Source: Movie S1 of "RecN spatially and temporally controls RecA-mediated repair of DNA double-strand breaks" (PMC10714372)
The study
The authors use Escherichia coli lacking recN, damage the DNA with mitomycin C (MMC), and switch RecN on at chosen times from an arabinose-inducible plasmid, to test how RecN, an SMC-like protein, takes part in double-strand break repair.

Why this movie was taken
It follows RecN and the nucleoid together in live cells. ΔrecN cells carrying pBAD-GFP-RecN (functional, wild-type RecN) were treated with MMC (1.5 µg/ml) for 90 min without arabinose, then moved to MMC-free medium with arabinose to induce GFP-RecN. After 30 min they were mounted on an agarose pad with arabinose and imaged every 1 min (100x oil objective). One merged panel: green, GFP-RecN; magenta, HU-mCherry, a DNA-binding protein that marks the nucleoid. The printed clock runs from 30 to 70 min, apparently counted from release into arabinose. A scale bar is drawn; its length is not given for the movie (2.0 µm in the matching figure). A companion movie shows an ATPase-motif mutant, K35A.

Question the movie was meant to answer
Where is newly induced GFP-RecN in the cell, and does the nucleoid signal change over time, and if so where?

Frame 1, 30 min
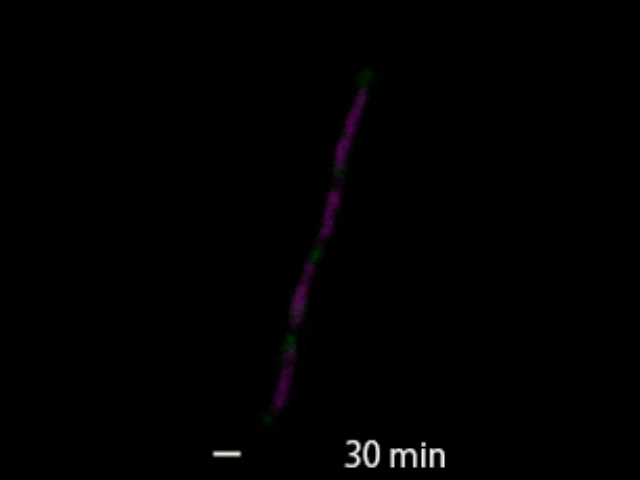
This *E. coli* cell has entered its repair period as a long filament, with newly made RecN still faint and only partly gathered outside its DNA. MMC crosslinks DNA, and processing of the lesions or replication through them can produce double-strand breaks. RecBCD then resects the ends and loads RecA, which searches for an intact homologous copy and triggers the SOS response. That response normally induces RecN strongly, and its SulA product blocks FtsZ, so cells keep growing without dividing. Here RecN was withheld during damage and supplied only afterwards, so the experiment asks what late-arriving RecN does to chromosomes already carrying lesions.

HU-mCherry marks four elongated nucleoid masses in a row, separated by gaps, within one apparent filament about 25 µm long if the bar is 2 µm. The masses are probably chromosomes that have replicated and separated, but MMC also leaves ΔrecN cells with fragmented nucleoids (PMC13235916), so each need not be one whole chromosome. Septa would not be visible here. GFP-RecN, faint as expected early in induction, is densest at both poles and in the three gaps. Even so, about half of its total signal overlies the DNA, as a haze and as a patch in the third nucleoid about as bright as the pool in the first gap. The polar and gap pools could be RecN not yet bound to DNA, or clusters excluded by the nucleoid; this frame cannot separate these. Individual breaks are not labelled, so the damage is inferred from the treatment and filamentation.

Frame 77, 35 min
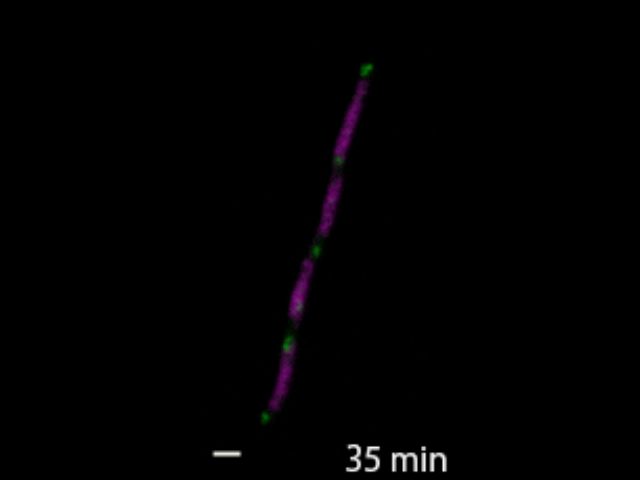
RecN is accumulating and gathering into compact clusters, while the four nucleoids stay separate. The broad polar and inter-nucleoid pools sharpen into foci mostly within the first two minutes, then stay in place and change little. Continuing arabinose-driven synthesis and GFP maturation probably feed them, but HU-mCherry brightens too, so better focus or display scaling may contribute to the apparent increase.

Stable foci suggest assembled RecN rather than freely diffusing protein. In other *E. coli* work, RecN forms RecA-dependent foci on damaged nucleoids and also cytoplasmic aggregates that ClpXP degrades. The polar clusters, lying beyond the DNA, fit the second kind, probably pushed there by nucleoid exclusion. A weaker focus persists within the third nucleoid, and the cluster in the last gap touches the end of the neighbouring nucleoid; these are better candidates for DNA-bound RecN, although overlap alone cannot prove binding. HU-mCherry shows no clear merging or compaction yet.

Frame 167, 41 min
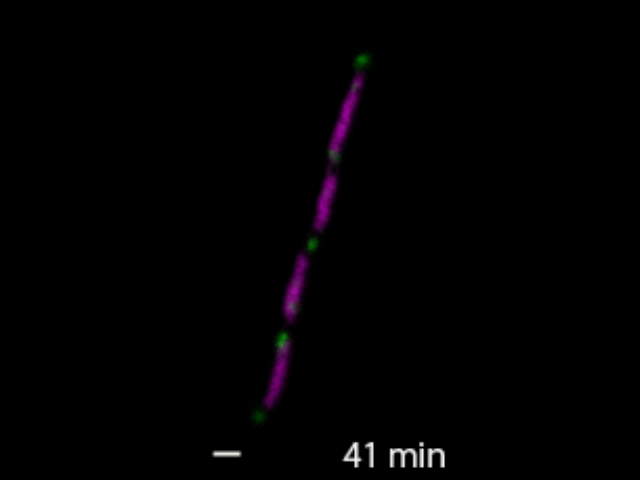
RecN keeps its established clusters while the chromosomes stay apart, so six more minutes bring little reorganisation of either. The faint RecN haze over the nucleoids fades by more than half while the foci brighten until about 39 min. Diffuse protein is probably joining the clusters, although the display could hide so weak a haze. The distance between polar clusters rises only about 2%, suggesting slow elongation. Division remains unassessed because the envelope is unlabelled.

The cluster in the first gap sits against the end of the first nucleoid throughout, much like the one bordering the fourth, so it too could be touching chromosomal DNA. The spot within the third nucleoid also persists, which fits RecN held at a repair site, perhaps through RecA, though an aggregate lying above or below the DNA would look similar. The central-gap cluster stays clear of DNA. The polar clusters look more diffuse only at the end, probably from a focus shift rather than dissolution.

HU-mCherry brightens by about a third, but the nucleoids neither shorten nor fill their gaps. The first gap stays at about a fifth of its neighbours' brightness and the other two stay almost dark, so reporter accumulation or imaging changes explain the rise at least as well as compaction, and brightening by itself does not close the gaps. If RecN is acting on broken DNA, it has not yet visibly rearranged whole chromosomes.

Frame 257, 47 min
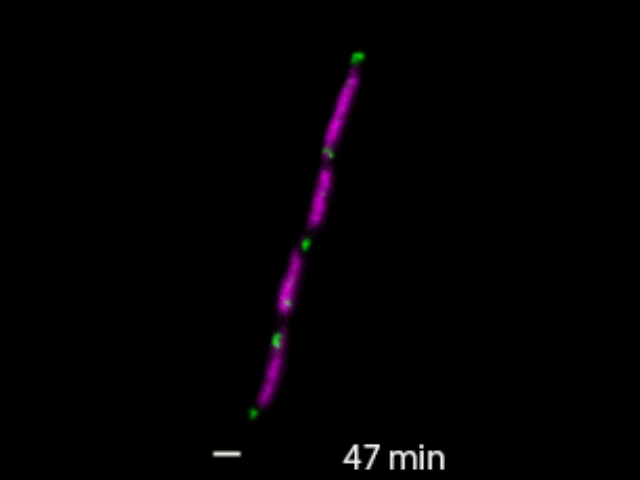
RecN remains concentrated in the same clusters, which argues for stable assemblies rather than protein being freely redistributed along the filament. The polar clusters tighten and brighten again from about 43 min, supporting the earlier view that their diffuse look was a focus change, not dissolution. The distance between them is essentially unchanged, so the slight elongation suggested earlier has not continued measurably.

At the end of the first nucleoid, the RecN cluster again resolves into the small arc, or two adjoining spots, that it showed before the focus softened. The spot inside the third nucleoid persists and sharpens, still compatible with a RecA-bound repair site. A fainter spot is also distinct within the second nucleoid, at the relative position where a weak one already lay.

The first sign of DNA entering the gaps appears from about 45 min. By 47 min faint HU-mCherry in the last gap reaches beyond the RecN cluster toward the third nucleoid, from almost nothing to about a seventh of nucleoid brightness, and the first gap is slightly fuller. The overlap between that RecN cluster and the fourth nucleoid itself has not increased, so the evidence for contact is no stronger. HU-mCherry brightens in all four nucleoids, but they neither merge nor clearly compact, and the central gap stays almost empty. The weak signal could be thin DNA extensions or stray light from the brighter nucleoids. Repair may be proceeding locally, below this resolution.

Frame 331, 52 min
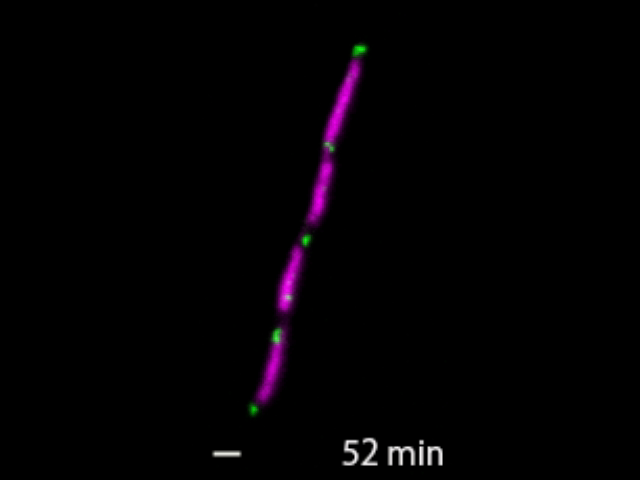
The chromosomes are now spreading along the filament, although the four nucleoids are still distinct. This is clearest in the first gap, where the second nucleoid approaches the RecN cluster at the end of the first, and HU-mCherry in the dim interval rises from about a quarter to two-fifths of its neighbours' brightness. The first nucleoid also creeps toward its pole, so the spread is not directed only at neighbouring DNA. The RecN clusters do not draw together, and the distance between the polar ones grows only about 1%, so the gap narrows because HU-mCherry extends rather than because the filament shortens. The nucleoids keep the same width across the cell and the gap gains relative to them, so neither blur nor uniform brightening is an adequate explanation.

In other work, RecN and RecA help segregating nucleoids come back together after MMC, giving broken DNA access to an intact copy, but RecN did not appear able to re-pair fully segregated chromosomes (PMC5343486). This could be an early step in such reunion, but ordinary nucleoid expansion would look similar.

The fourth nucleoid remains bright up to its bordering RecN cluster, and the spot within the third persists, keeping both as candidate DNA contacts. The central gap remains largely open, and the DNA still shows no compaction.

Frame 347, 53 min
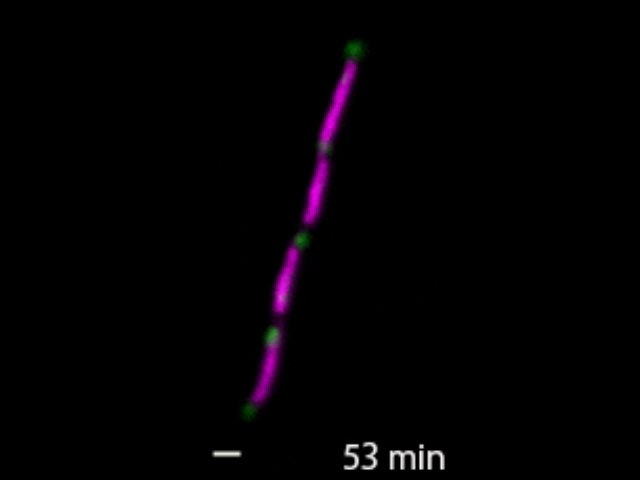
RecN most likely keeps the same assemblies over this minute. All its clusters, polar and inter-nucleoid alike, broaden and dim together without moving, which points to a focus change, as at 41 min, rather than dissolution or release. Peak brightness at the brightest pole falls by about half while total RecN signal falls only about a tenth, as defocus predicts. Genuine disassembly would be unlikely to hit every site at once. The spot within the third nucleoid fades in the same way, so its weakening does not show RecN leaving a repair site.

In the first gap, HU-mCherry still forms a dim strand from the first nucleoid through the RecN cluster to the second, at about two-fifths of their brightness, no fuller than a minute before. The softer RecN makes the chain look more continuous, but no new DNA has visibly entered the gap. The polar clusters stay about equally far apart, so the filament has not shortened. The strand fits chromosomal DNA starting to bridge two nucleoids at a RecN-marked position, without being a merger. The other gaps remain open or only faintly filled, and no nucleoid clearly compacts.

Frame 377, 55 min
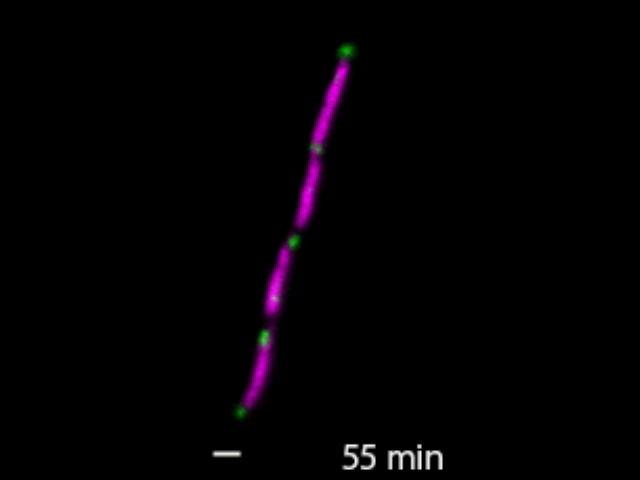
RecN has kept its assemblies intact: every cluster, after blurring further at 54 min, sharpens again in the same place by 55 min. Recovery at all sites at once supports the focus explanation and argues against RecN disassembling and reloading. The spot within the third nucleoid returns too, so that possible repair site is still occupied. Fainter RecN spots lie over the pole-facing end of the first nucleoid and within the second. They occupy the same relative positions as weak spots seen earlier, so they are probably persistent minor sites rather than new foci.

The sharper view also strengthens the case for DNA bridging the first gap. HU-mCherry still runs from the first nucleoid past the RecN cluster, again two adjoining spots across the filament, into the second, so blur alone is a less likely cause. The link is slightly fuller but stays at less than half the brightness of either nucleoid, suggesting little DNA spans it and that the masses have not merged. The second nucleoid also reaches slightly closer to the central RecN cluster, while the polar clusters stay equally far apart. DNA is probably still spreading along the filament, without clear compaction.

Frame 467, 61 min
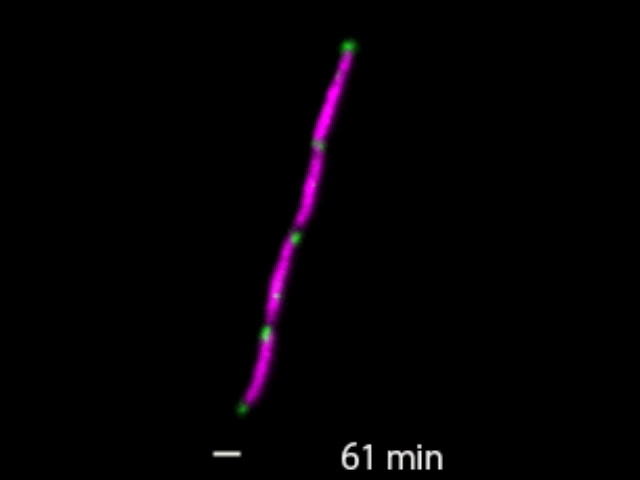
The chromosomes are spreading into all three gaps, so the row of separate nucleoids is becoming a chain, although the links are unequal. HU-mCherry in the first gap reaches about half the brightness of its neighbours, but only about a quarter in the central gap and a third in the last. The third nucleoid extends a tapered, dimmer end toward the RecN cluster bordering the fourth, and faint HU-mCherry from the second and third nucleoids meets beside the central RecN cluster, so that cluster is no longer clear of DNA. The links persist when RecN foci are sharpest, at 60 min, making blur an unlikely sole cause. The gaps also gain relative to the nucleoids, so overall HU-mCherry brightening does not explain the change.

RecN clusters keep their spacing and the filament its length, so DNA moves into the gaps rather than being drawn in by converging clusters. This fits RecN-assisted reunion of sister chromosomes for homologous repair. However, the first nucleoid also closes about half the remaining distance to its pole, where it has no sister, so general decompaction may contribute.

The spot within the third nucleoid persists, and the fainter one within the second keeps its relative position, which makes it a credible second RecN site on or over the DNA.

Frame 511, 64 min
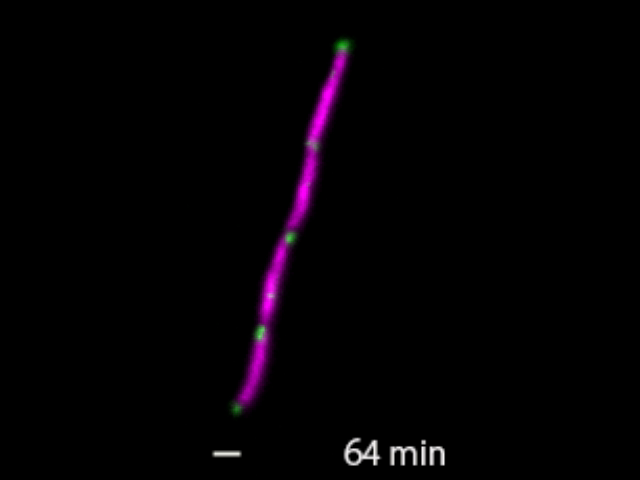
The chromosomes continue to fill the gaps at a good pace, but they have not blended into one uniform mass. In these three minutes HU-mCherry rises in the central gap from about a quarter to nearly two-fifths of the neighbouring brightness, and in the last gap from a third to nearly half. It runs past all three inter-nucleoid RecN clusters, including at 62 and 63 min, when the foci are sharpest, so the links do not depend on the softer focus at 64 min. Bright cores remain in the nucleoids, with dimmer DNA between them. The nucleoids are therefore being joined mainly at their ends, probably by extension or local reassociation, while polar spacing is unchanged.

The central RecN cluster and the one bordering the fourth nucleoid lie at the side of the cell, about 0.2 µm off the DNA's midline if the bar is 2 µm, as they did before DNA reached them, whereas the first spans the filament as two spots. DNA therefore passes beside clusters that were already there. RecN could be holding it, but these could equally be stable aggregates. The spot within the third nucleoid persists off the midline too, and the fainter one in the second stays at the same relative position.

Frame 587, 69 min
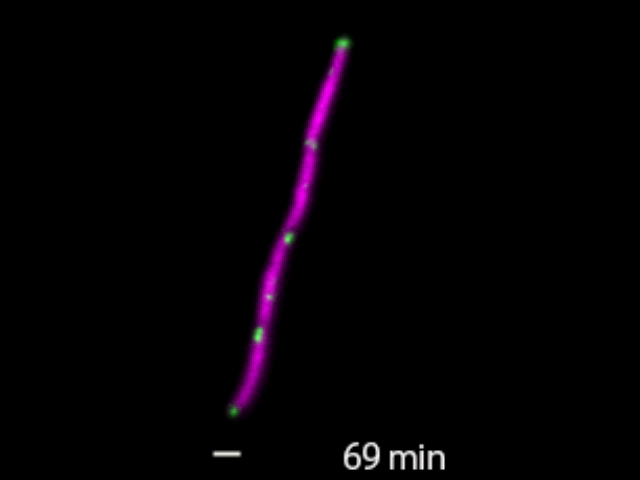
The chromosomes go on joining, with no plateau: the two gaps that lagged behind fill most clearly. HU-mCherry in the central gap rises from nearly two-fifths to just over half of the neighbouring brightness and in the last gap from just under half to nearly two-thirds, while the first gap gains a little. The nucleoid cores do not brighten overall meanwhile, and DNA keeps the same width across the cell, so this is DNA spreading rather than a brighter reporter or blur. Total HU-mCherry peaks at 67 min and then falls slightly, yet the gaps keep gaining relative to the cores. No distinct dark interval remains between nucleoids, only shallow dips beside the RecN clusters.

The distance between polar clusters grows by about 1.6%, after hardly changing over the previous interval, so the filament is lengthening again and the links form while the cell stretches. Continuity could bring homologous DNA near enough for RecA-mediated pairing, though neither pairing nor completed repair is visible.

The RecN spot within the second nucleoid stays at the same relative place, making it a likely stable RecN site alongside the one in the third. Whether RecN's ATPase drives the joining requires comparison with K35A, and with damaged cells lacking RecN.

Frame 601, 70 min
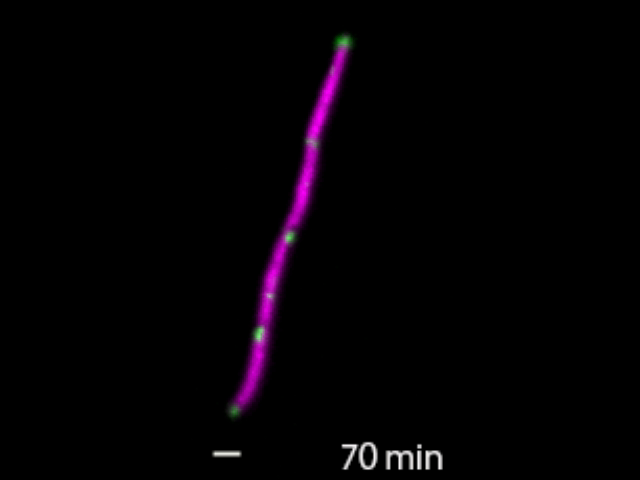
The chromosomes end the movie as one nearly continuous chain, and this last minute adds no clear new event. HU-mCherry is slightly fuller in the central and last gaps, reaching about three-fifths to two-thirds of the neighbouring brightness in all three, but the one-minute change is small. The polar clusters stay equally far apart within error. The spots within the second and third nucleoids both remain, at undiminished contrast despite slightly softer focus.

Over 40 minutes, RecN assembled early and kept the same relative positions while the filament lengthened. DNA then spread past its inter-nucleoid clusters in sequence: the first gap began filling at about 45 min and was bridged by about 60, whereas the central and last gaps gained most after 57 min and were still filling at 69. That order fits RecN promoting reunion of chromosomes for homologous repair, but does not prove it. If the row arose by two rounds of segregation, the central gap separates cousins rather than immediate sisters. If the masses are instead fragmented nucleoids, as damaged cells lacking RecN often show, closure would mean restored nucleoid continuity rather than sisters meeting. General decompaction remains a third possibility, since DNA also spread toward both poles.

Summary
MMC leaves *E. coli* with crosslinked and probably broken chromosomes; RecA-mediated repair needs an intact homologous copy. This filament began at 30 min with four separated nucleoid masses and newly induced RecN densest at both poles and in the three gaps, with about half its signal still over the DNA. By about 32 to 35 min, RecN had gathered into compact clusters, which persisted to 70 min with a weaker spot inside the third nucleoid and fainter ones over the first and second. Brief synchronous dimming, as at 53 min, was most likely a focus change. HU-mCherry brightened from the start, but until about 44 min the gaps did not fill. The first gap then filled gradually, to two-fifths of nucleoid brightness by 52 min and about half by 60 min. The central and last gaps followed, from about a fifth and a quarter at 57 min to about three-fifths and two-thirds at 70 min, with no plateau at 64 min. The polar clusters separated by about 7.5% overall, a slow elongation. The DNA therefore spread into the gaps rather than being drawn together by shortening. This fits RecN-assisted chromosome reunion; repair itself was not visible.

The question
The movie answers both parts for this cell. GFP-RecN forms clusters at both poles and between nucleoids (47 min), plus smaller spots over nucleoids. The HU-mCherry signal does change: separate masses at 30 min become a near-continuous chain at 70 min, with filling in all three gaps, at RecN-marked positions, and toward both poles. Blur and overall brightening do not explain it: DNA width across the cell is constant, and late filling continues while nucleoid cores no longer brighten. In the companion K35A cell, RecN also clusters at the poles and between DNA masses, yet the central gap deepens, from about 0.3 to about 0.1 of nucleoid brightness, and DNA draws back from one pole. Clustering therefore does not need normal ATPase function, whereas gap filling may. With one cell each, different starting nucleoids and no RecN-free control, causation remains unproven.

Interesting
First, the gap clusters keep fixed relative positions, near the quarter points and middle of the filament, and two lie off the DNA's midline from early on, before DNA extends past them (35, 64, 70 min). They may be stable aggregates, or RecN anchored near blocked division sites. Similar clusters in K35A show that cluster position alone does not reveal active repair. I am confident of the persistence, not the cause. FRAP, a ZapA marker, and *recA* or *clpX* mutants would help.

Second, RecN's spot within the third nucleoid keeps nearly the same relative position throughout, while DNA spreads beyond it toward the last gap (47 to 70 min); the fainter spot in the second nucleoid does the same. They may mark constrained repair sites, or aggregates beside the DNA. Other work reports that K35A is still recruited to MMC-induced breaks but is not disassembled after release (PMC6856136), so persistence alone cannot show successful repair. Confidence in repair sites is low to moderate; an I-SceI break with a labelled locus and RecA would test it.

Third, DNA also reaches closer to both poles, where no sister lies, so general decompaction may contribute to the joining. In earlier work RecN merged segregating nucleoids after MMC without condensing them, and did not appear able to re-pair fully segregated chromosomes (PMC5343486). The masses here could instead be fragmented nucleoids regaining continuity. I am confident of the spreading, not of which process drives it. Tracking *ori* and *ter* loci, with more K35A cells and RecN-free controls, could separate these.

